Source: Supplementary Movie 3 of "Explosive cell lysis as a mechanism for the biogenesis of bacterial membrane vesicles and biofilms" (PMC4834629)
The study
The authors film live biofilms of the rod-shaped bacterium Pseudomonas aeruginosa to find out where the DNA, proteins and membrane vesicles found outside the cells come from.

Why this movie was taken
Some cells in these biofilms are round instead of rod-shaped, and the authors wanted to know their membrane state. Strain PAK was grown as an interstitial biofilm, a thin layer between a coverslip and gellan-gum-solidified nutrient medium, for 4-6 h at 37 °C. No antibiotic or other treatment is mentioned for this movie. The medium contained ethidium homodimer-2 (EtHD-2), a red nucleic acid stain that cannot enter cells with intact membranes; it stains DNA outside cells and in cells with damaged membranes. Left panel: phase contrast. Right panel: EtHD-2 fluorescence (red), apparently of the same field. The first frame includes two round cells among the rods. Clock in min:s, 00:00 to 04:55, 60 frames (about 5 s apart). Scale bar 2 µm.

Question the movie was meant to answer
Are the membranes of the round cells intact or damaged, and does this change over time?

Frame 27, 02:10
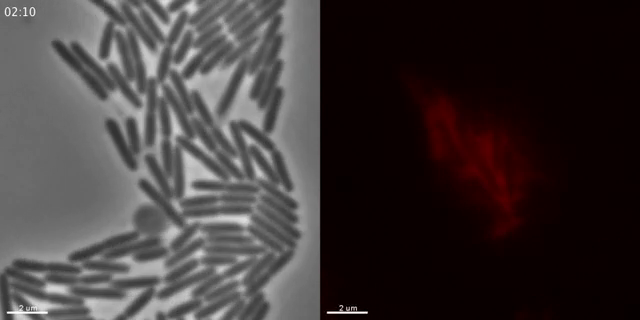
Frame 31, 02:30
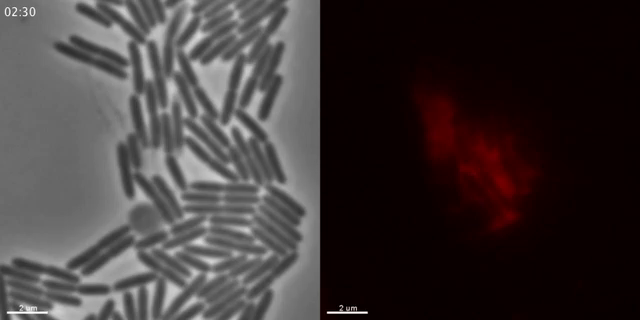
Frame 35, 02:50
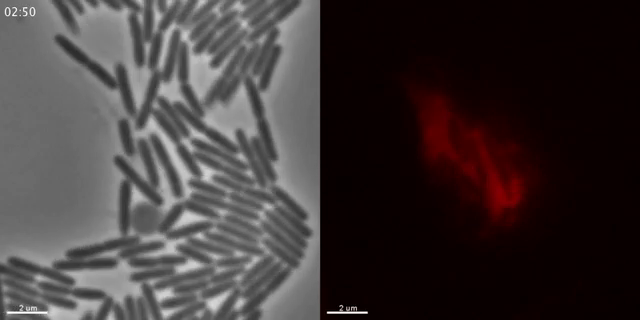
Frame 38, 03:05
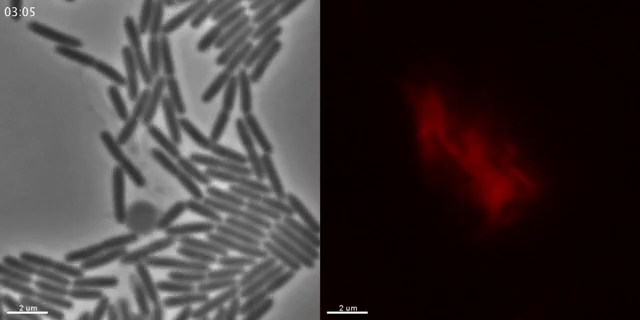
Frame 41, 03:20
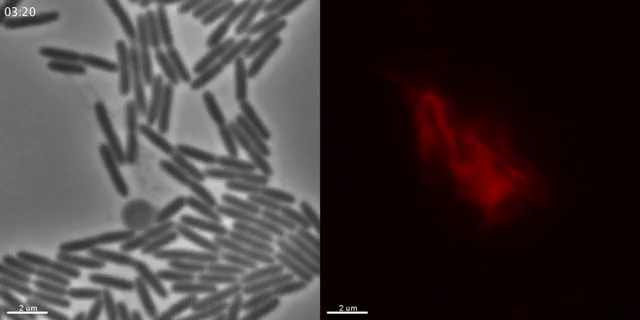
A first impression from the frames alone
DNA repeatedly forms hairpins along individual rods and loses them when those rods move off. Seen: a bright EtHD-2 loop runs along rods at 02:10-02:20 and becomes a diffuse block by 02:30. It re-forms around cells entering at 03:15-03:20, and forms again along an upright pair at 04:55. The rods themselves are not filled with dye. Inference: DNA adheres to cell surfaces or pili, or is excluded by cell bodies and piled along their flanks. Rapid loss of the loops suggests reversible contact or elastic recoil. This is a cell-scale view of how matrix DNA could couple to moving cells.

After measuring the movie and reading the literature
Bacteria leave rod-shaped holes in shed DNA
In two of three bright DNA loops checked, the dark centre of the loop is a living rod lying in a patch of shed DNA, and the hole is gone once the rod has left; what moves the DNA is untested.

Not tested: no confocal stack, bead, mutant or DNase experiment is available here, so the cause of the loops is inferred. No control edge was measured for the deformation claim.

A round cell bursts and its DNA forms a patch through which living rods keep moving. The bright loops are real at frames 26-29 and 40-43, and weaker at 59-60. Read directly from the side-by-side panels they seem to run over cells. That is a display error: red is displaced about 0.5 um to the right, with the same offset within 2 px in x in 39 of 39 frames. Correcting it raises the phase-red correlation from -0.115 to 0.41, highest at zero time lag. DNA then lies between cells and the dark centre of the loop is a rod, clearly in two of three events.

At event 1, a single rod reads 49 between flanks of 62 and 72; two frames later the rod has gone and the same place reads 71-74. Event 2 refills by frame 45, though below its earlier level. One observation does not fit neatly: at frame 30 the hole is almost filled while phase still shows the rod. A delay between exposures might explain it, but I could not measure one. Across the movie, ground newly covered by rods dims about 20% and vacated ground brightens about 15%, in 15 and 17 frame pairs; time-shifted masks do not reproduce this. Exclusion of DNA by rod bodies is therefore the best explanation.

Whether rods also heap up or drag DNA is unsettled. Flanks brighten about 13% and 11% in the two events, the second with a merged mask, and former flank ground loses brightness relative to far ground. Yet flanks of newly arriving rods gain no more than far ground over one, two or three frames, and the ring nearest the cell gains nothing. At event 2 the normalised patch edge advances 20, 13 and 11 px at three thresholds and returns 8, 6 and 7 px. Event 1 shows this at two of three thresholds, and little return in raw brightness. Pushing, adhesion and layering remain possible.

Movie 1 repeats the filling of gaps, but not the reversible loop. Movies 5 and 6 cannot test it.

The paper uses the movie to show dye exclusion by intact cells; its Fig. 1b shows streaks between rods. Figures 2 and 5-8 were not opened, including 6d, which uses the same dye. The nearest paper opened, PMC4306409, describes coats and tendrils aligned with motion and pilus-DNA binding; its primary source was closed to me. What remains is a modest new case: transient rod-shaped voids, with possible matrix deformation in two events.

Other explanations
(a) Adhesion to cell surface or pili, with release: about 20% as contributor. For: event 2 edge shift; published pilus-DNA binding. Against: in event 1 the bright arms stay in the patch when the rod goes; the ring 2-4 px from new rods gains nothing (-0.009 against 0.054). Decisive mutant test not available. (b) Elastic recoil causing loop loss: about 15%; refilling suffices, though partial edge return occurs. (c) Dye-filled rods: rejected, rods are darker than gaps. (d) Misregistration or compression creating the loops: under 5%; the panel offset is real and misplaces the arms on the cells, but the loops exist within the red channel. (e) Rods optically shading DNA above or below them: possible contributor (about 20%), untested without z-stacks; whole-patch red does not dip as rods enter.

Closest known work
Nearest opened: PMC4306409 (passages), a review by the same group: interstitial biofilm eDNA forms a fine coat on cells or foci with thin tendrils radiating along cell motion, pili bind DNA, and cells orient in aligned DNA. Same: DNA geometry tied to moving cells. Left as new: rod-shaped voids that open and close within seconds, seen clearly in two events. Its primary source PMC3710876, and PMC3984292, could not be opened, so prior display there is not excluded. PMC10682433 (passages): bulk viscoelasticity and eDNA fibres, no single moving cells. PMC8131026 (passages): eDNA release, nothing matching in passages read. PMC7979868: abstract only.

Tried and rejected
Unregistered overlays that placed arms on rods, corrected by the offset scan; the first scan printed nothing. General flank pile-up: not above far ground. Raw-brightness edge at event 1 showed little return (17 to 21 then 18 px). Masks at frames 28 and 42 failed and frame 41 merged neighbours, so fixed-line profiles were used.

